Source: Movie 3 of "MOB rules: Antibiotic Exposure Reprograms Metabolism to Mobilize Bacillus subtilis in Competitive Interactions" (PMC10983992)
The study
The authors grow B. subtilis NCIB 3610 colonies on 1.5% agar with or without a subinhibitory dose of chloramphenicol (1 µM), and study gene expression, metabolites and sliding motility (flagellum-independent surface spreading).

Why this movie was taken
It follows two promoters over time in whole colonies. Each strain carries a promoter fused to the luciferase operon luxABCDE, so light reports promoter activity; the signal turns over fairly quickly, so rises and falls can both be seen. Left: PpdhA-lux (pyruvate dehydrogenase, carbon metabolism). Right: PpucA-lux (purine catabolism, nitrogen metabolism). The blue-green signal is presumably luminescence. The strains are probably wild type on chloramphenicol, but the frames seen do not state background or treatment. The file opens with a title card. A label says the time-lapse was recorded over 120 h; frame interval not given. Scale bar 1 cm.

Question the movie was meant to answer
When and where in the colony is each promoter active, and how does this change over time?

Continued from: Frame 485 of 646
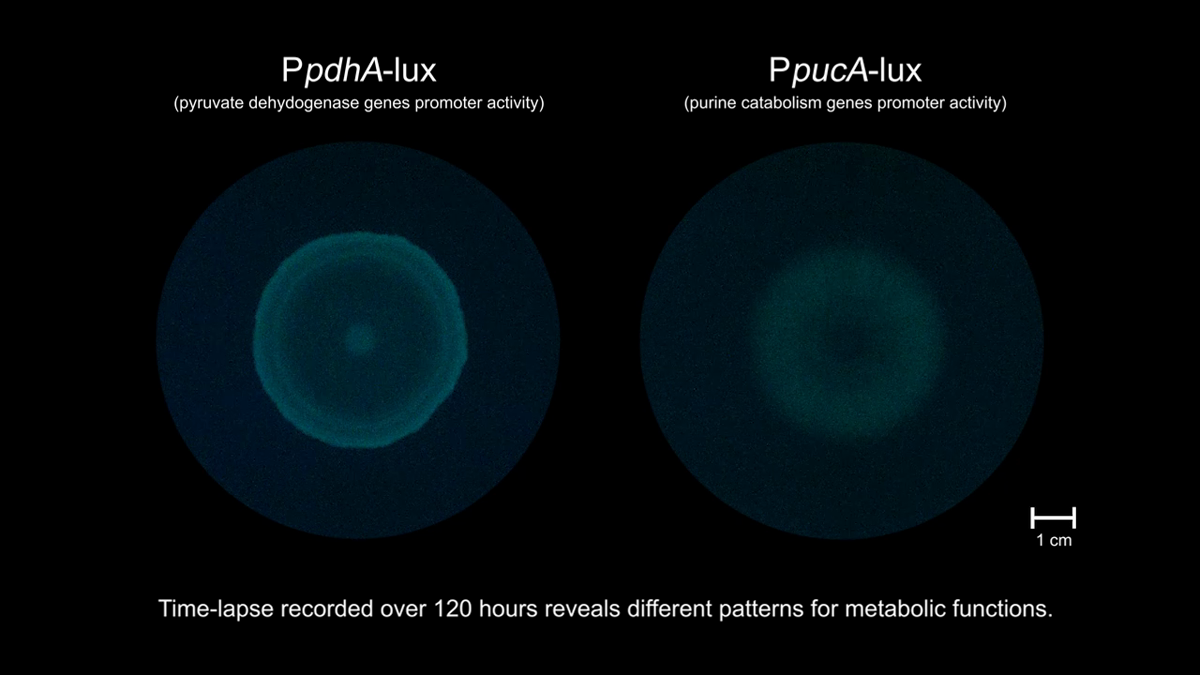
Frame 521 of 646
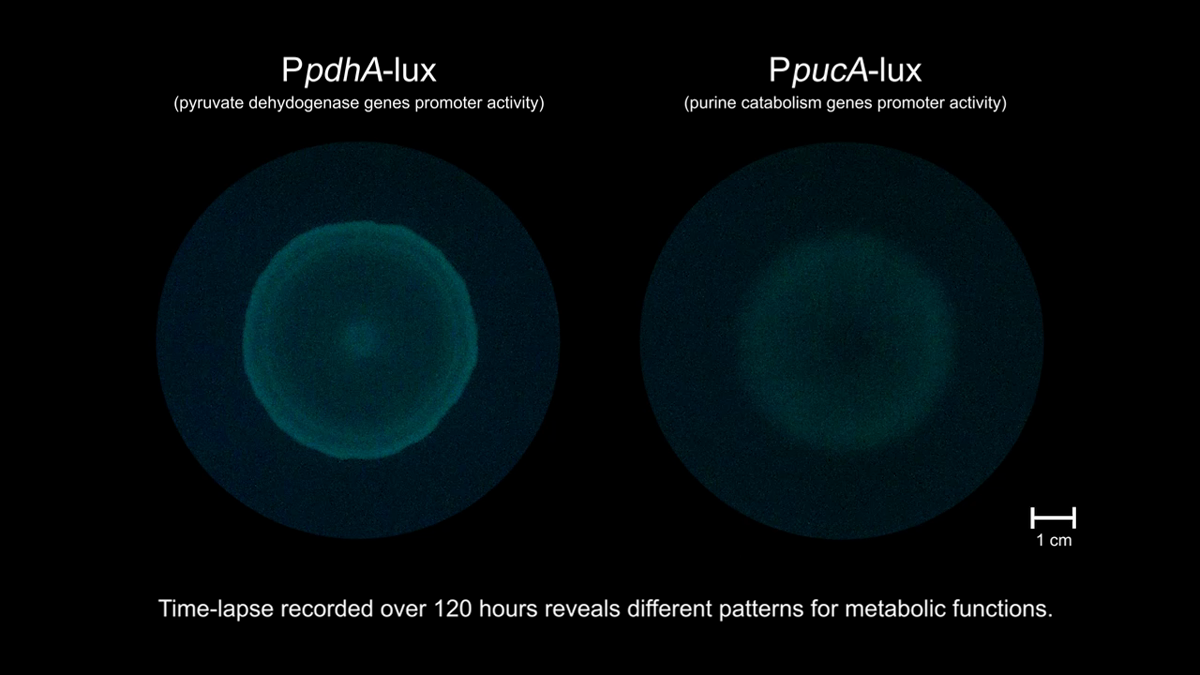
Purine catabolism now gains on the advancing front while it weakens behind. The PpdhA edge moves from about 50 to 54.5 mm across, but the PpucA limit moves slightly faster, from about 46 to 51 mm, and its brightest part shifts outward faster still. If the colonies match, the outer trail shrinks below 2 mm on each side and the crest lies about 7 mm behind the edge, compared with about 9 mm when the interval began. Cells therefore seem to turn on purine breakdown sooner after the front passes, perhaps because preferred nitrogen in the agar is already drawn down when they arrive. Scavenging begins within the roughly 7 mm PpdhA belt, so before carbon flux drops.

The PpucA crest becomes only slightly fainter, but light nearer the centre falls by about a third or more, and the centre is clearly darker. Inner cells may be exhausting purines, inducers or energy.

In the PpdhA colony, the founder patch holds and then starts to dim, while cells just outside it brighten, so its border softens. The rest of the interior stays unchanged. Modest carbon use is therefore probably reaching only the nearest neighbours of the founders, perhaps on diffusing products.

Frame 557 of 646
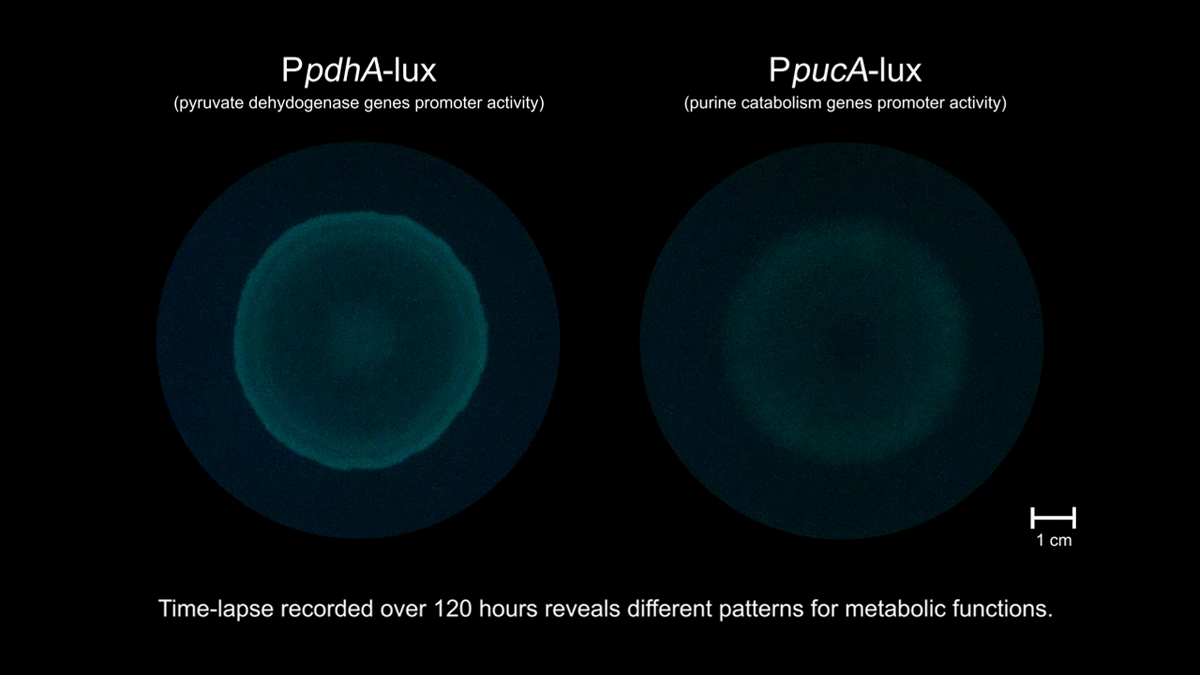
The founder cells lose their renewed carbon-metabolism signal while their surroundings keep it, and PpucA activity retreats further from the centre. The PpdhA founder patch dims by about a third and loses its sharp outline, leaving a diffuse zone roughly 15 mm across, still dimmer than the belt. Cells a few millimetres beyond the original inoculum hold about the same light, and a dimmer trough deepens outside them. The wider zone therefore comes more from fading of the founders than from new expression. The founders' second carbon supply is probably running down or diffusing away to neighbours, though oxygen for luciferase could also contribute.

The PpucA dark centre broadens and deepens, and what remains is a ring. This supports the earlier suspicion that inner cells are losing purine catabolism. If the colonies match, continued PpdhA light at the centre argues against a general loss of energy there; purine or inducer depletion, or nitrogen freed by lysis, could instead shut the pathway down.

The PpdhA edge still advances, from about 54.5 to 59 mm, with the PpucA limit rising to roughly 57 mm, so purine use continues to close on the front.

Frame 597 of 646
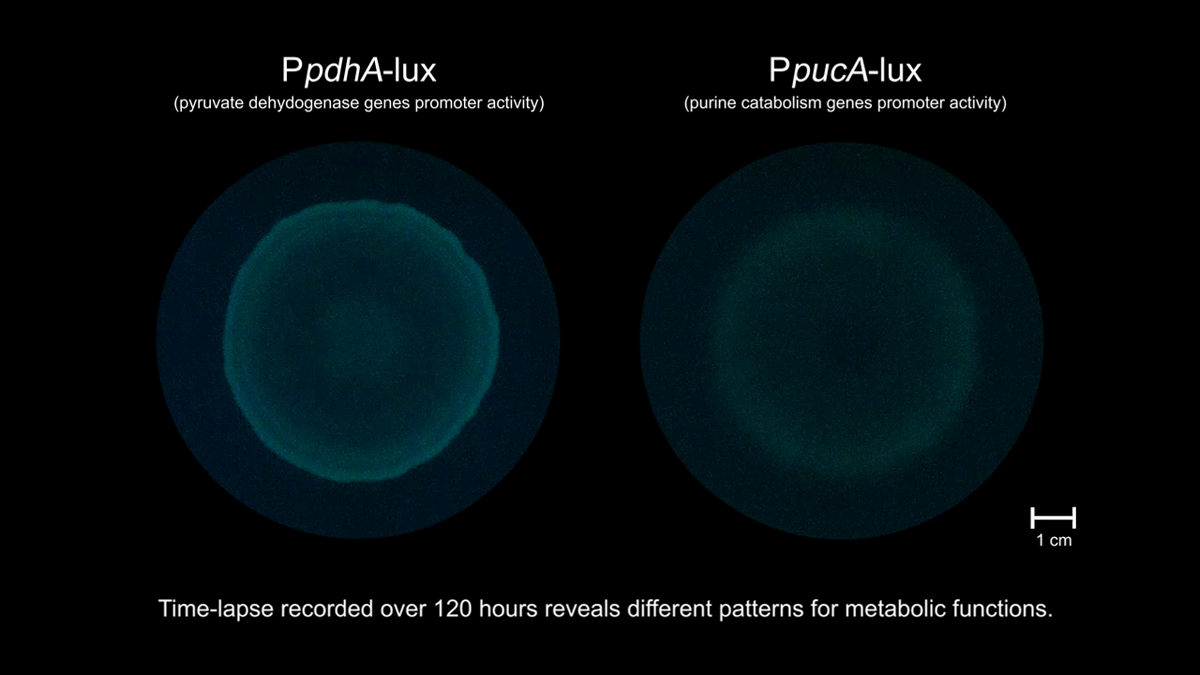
The colony keeps advancing on carbon-rich metabolism at its front, while purine catabolism becomes more confined to a faint ring just behind it. The PpdhA edge moves from about 59 to 64 mm across without clear slowing, and its outer belt persists near 7 mm wide, if slightly dimmer, so front cells probably still reach enough fresh nutrient to sustain growth and spreading.

The central PpdhA zone widens from about 15 to nearly 20 mm but becomes shallower, with light falling in the founders and rising slightly at the zone's outer border. Inner cells probably share a limited supply of reused overflow or lysis products over a larger area. Renewed carbon flux there stays well below that of the belt.

The PpucA ring's outer limit moves from about 57 to 63 mm, faster than the PpdhA edge. Its crest loses little light, but the interior behind it keeps darkening, so the zone sharpens into a ring. Cells therefore seem to run purine breakdown as a transient phase around and after the passage of the front, then shut it down. If the colonies match, the phase now begins within about 1 mm of the edge, though the ring's diffuse border makes this distance uncertain.

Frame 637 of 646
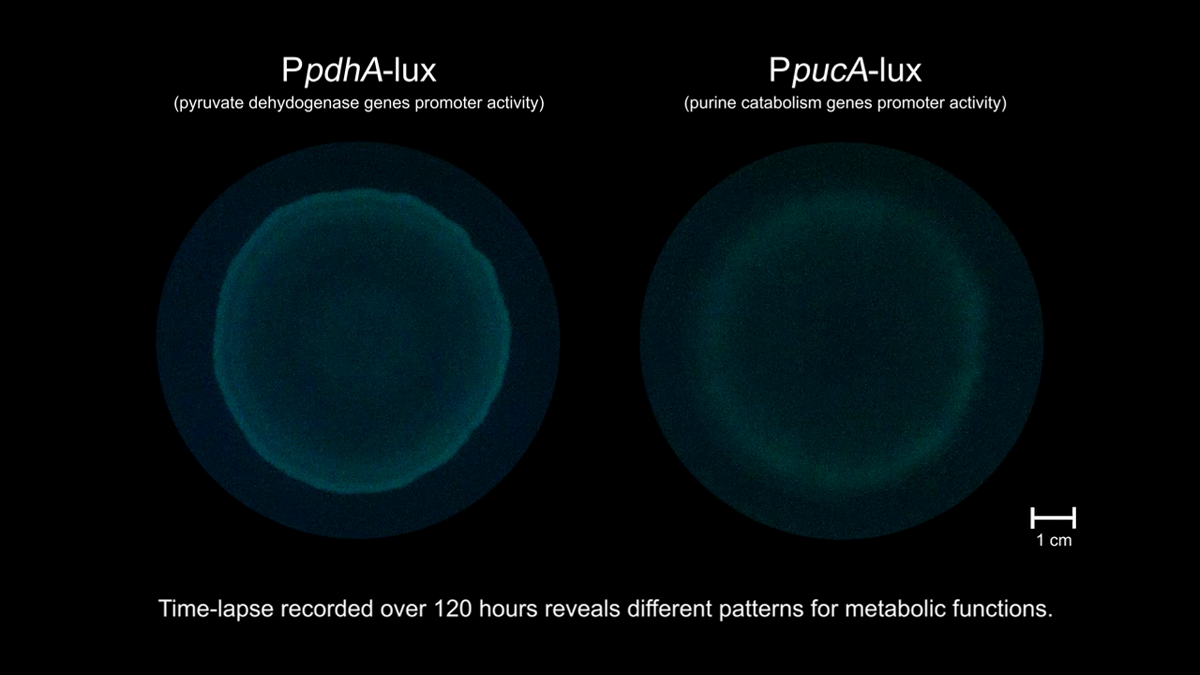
The front cells keep converting fresh agar into new colony at a slightly slower pace, and purine catabolism now sits almost at the front. The PpdhA edge moves from about 64 to 69 mm across, and its belt is a little dimmer, so nutrients ahead probably remain sufficient but may be declining. The central PpdhA zone fades most in the founders, leaving a very weak ring about 16 mm across around a darker middle. The inner cells' second supply of carbon is probably running out from the centre outward.

The PpucA outer limit moves from about 63 to 70 mm while the dark interior widens with it. The ring no longer fades; it narrows and brightens slightly, unevenly around its circumference, so recently arrived cells probably express the pathway at least as strongly as those before them. Because its limit now equals or exceeds the PpdhA colony's width, the two colonies cannot be assumed to match closely, and a distance behind the front can no longer be read. Purine breakdown still looks like a passing phase, since cells left behind lose the signal. Lingering PpdhA light in the interior argues against complete energy loss there.

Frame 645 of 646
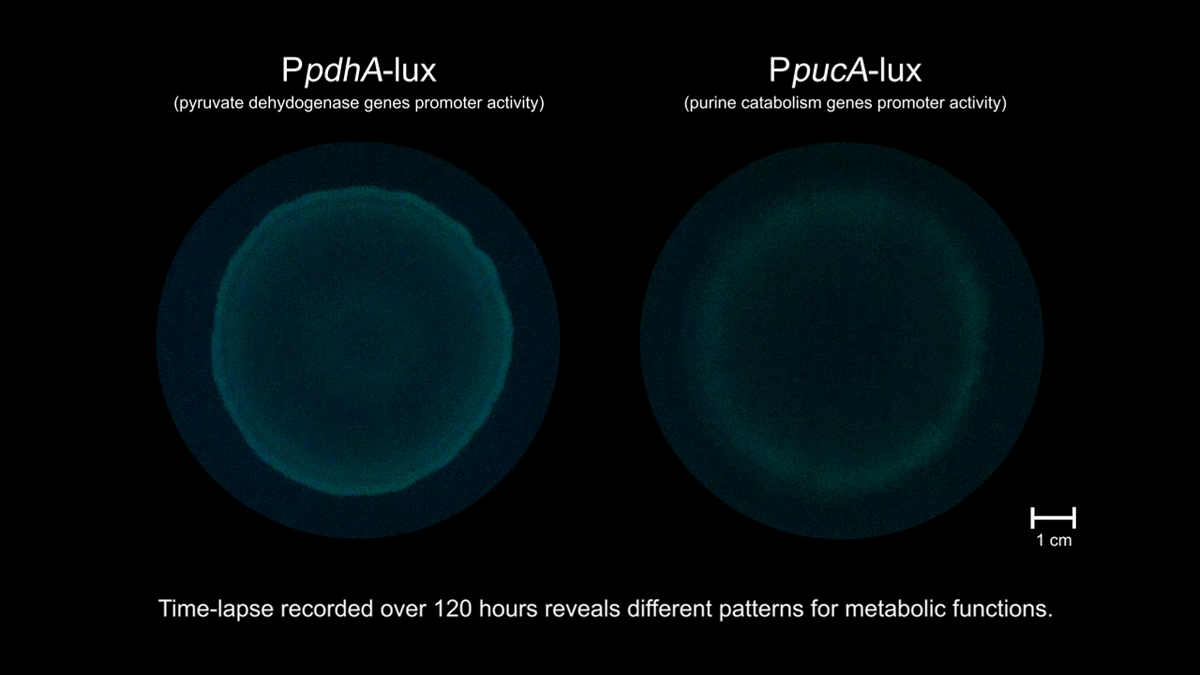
The colony ends the recording still expanding, with its metabolic zones little changed over this short interval. The PpdhA edge advances by a little under 1 mm across, in line with its recent pace, and about 1 cm of open agar remains ahead of it. Front cells have therefore not visibly run out of nutrients or stopped spreading.

The PpdhA belt is still strongest at the margin and fades inward to a weakly lit interior, where only a very faint ring, about 16 mm across, marks the outward spread of the founders' second phase. The oldest cells probably keep a low carbon flux. The PpucA ring holds its faint light around a broad dark interior, brighter on some sides than others, and any outward shift is too small to separate from its diffuse edge. Purine catabolism is therefore not declining at the ring itself, with cells probably turning it on at or near the front and off again further in. Whether falling nitrogen, purine supply or inducers time this switch cannot be told from light alone.

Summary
The colony probably works as a growing front that leaves older, nutrient-altered cells behind. Nominal times below assume evenly spaced recording over 120 h after the title card (about 0.2 h per frame).

PpdhA light appears at the founder site near frame 97 (first hours), peaks there near frame 133 (about 9 h), then falls as the colony spreads. The front accelerates until about frame 261 (37 h, 19.5 mm across), then advances nearly linearly, slowing by roughly 15-20% by the end (about 70 mm). Growth and sliding probably both contribute. The founder patch dims, recovers, and the interior dims again from about frame 323 (50 h), leaving a bright outer belt about 7 mm wide.

PpucA light appears near frame 350 (56 h) as a ring behind where the PpdhA front would be. It is brightest near frame 435 (74 h), then moves outward as its interior darkens, ending as a faint ring close to the front. The founder area regains PpdhA light around frames 447-509 (77-90 h), then fades while a weak zone spreads around it. Front cells probably keep high carbon flux, and purine breakdown follows as a passing phase.

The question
The movie answers this partly. Where and when each reporter gives light is clear. PpdhA is early, is strongest at the rim (frames 179–221), nearly fills the colony (frames 261–323), and later is strongest at the margin with a weaker interior (frames 409–645). PpucA is undetectable through frame 323, forms a ring (from about frame 350), adds a founder spot (frames 381–473, peak near 428), and then moves outward.

Light is not purely promoter activity: cell density, oxygen and energy also affect it. In related work, other lux reporters in chloramphenicol-mobilized colonies were also bright in the centre at 24 h and at the edge by 48 h (PMC13689557), so some of the shift to the margin may not be specific to carbon metabolism. The two colonies are separate, so their overlap is inferred, and at the end PpucA light reaches at least as far as PpdhA, so they may not match. The smooth, round, wide spread resembles the chloramphenicol-treated colony of the paper's companion Movie 2 more than its slower, lobed untreated one. Treatment is therefore likely, but without an untreated reporter colony no chloramphenicol effect on either promoter can be established.

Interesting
1. The founder region regains PpdhA light while its PpucA spot fades (frames 447–509), and then loses it from the centre outward. The PpucA spot is smaller, about 3 mm against about 6 mm. Cells there may reuse overflow or lysis products. The regained light is clear; the cause is a guess. A constitutive lux strain, viability staining and acetoin-pathway mutants would test it.

2. PpucA light catches up with the PpdhA edge: the gap falls from about 3.5 mm per side (frame 381) to 1.5 mm (frame 521) and near zero by the end, a delay shrinking from roughly 12 h to about an hour or less. Front cells may reach nitrogen shortage sooner as agar nutrients deplete. The narrowing is clear by more than one measure of the ring, but a faster PpucA colony could also produce it. Two reporters in one colony, with added glutamine, would test it.

3. PpucA first appears as a ring about 21 mm across at its crest, skipping most older cells. In other work, TnrA activates *pucA* and *pucR* when nitrogen is limiting (PMC4475385), so switching on may need a particular local mix of nitrogen, inducer and energy. The ring is clear, the explanation moderate to weak. Spatial metabolite imaging, plus *tnrA* and *pucR* mutants, would separate these causes.

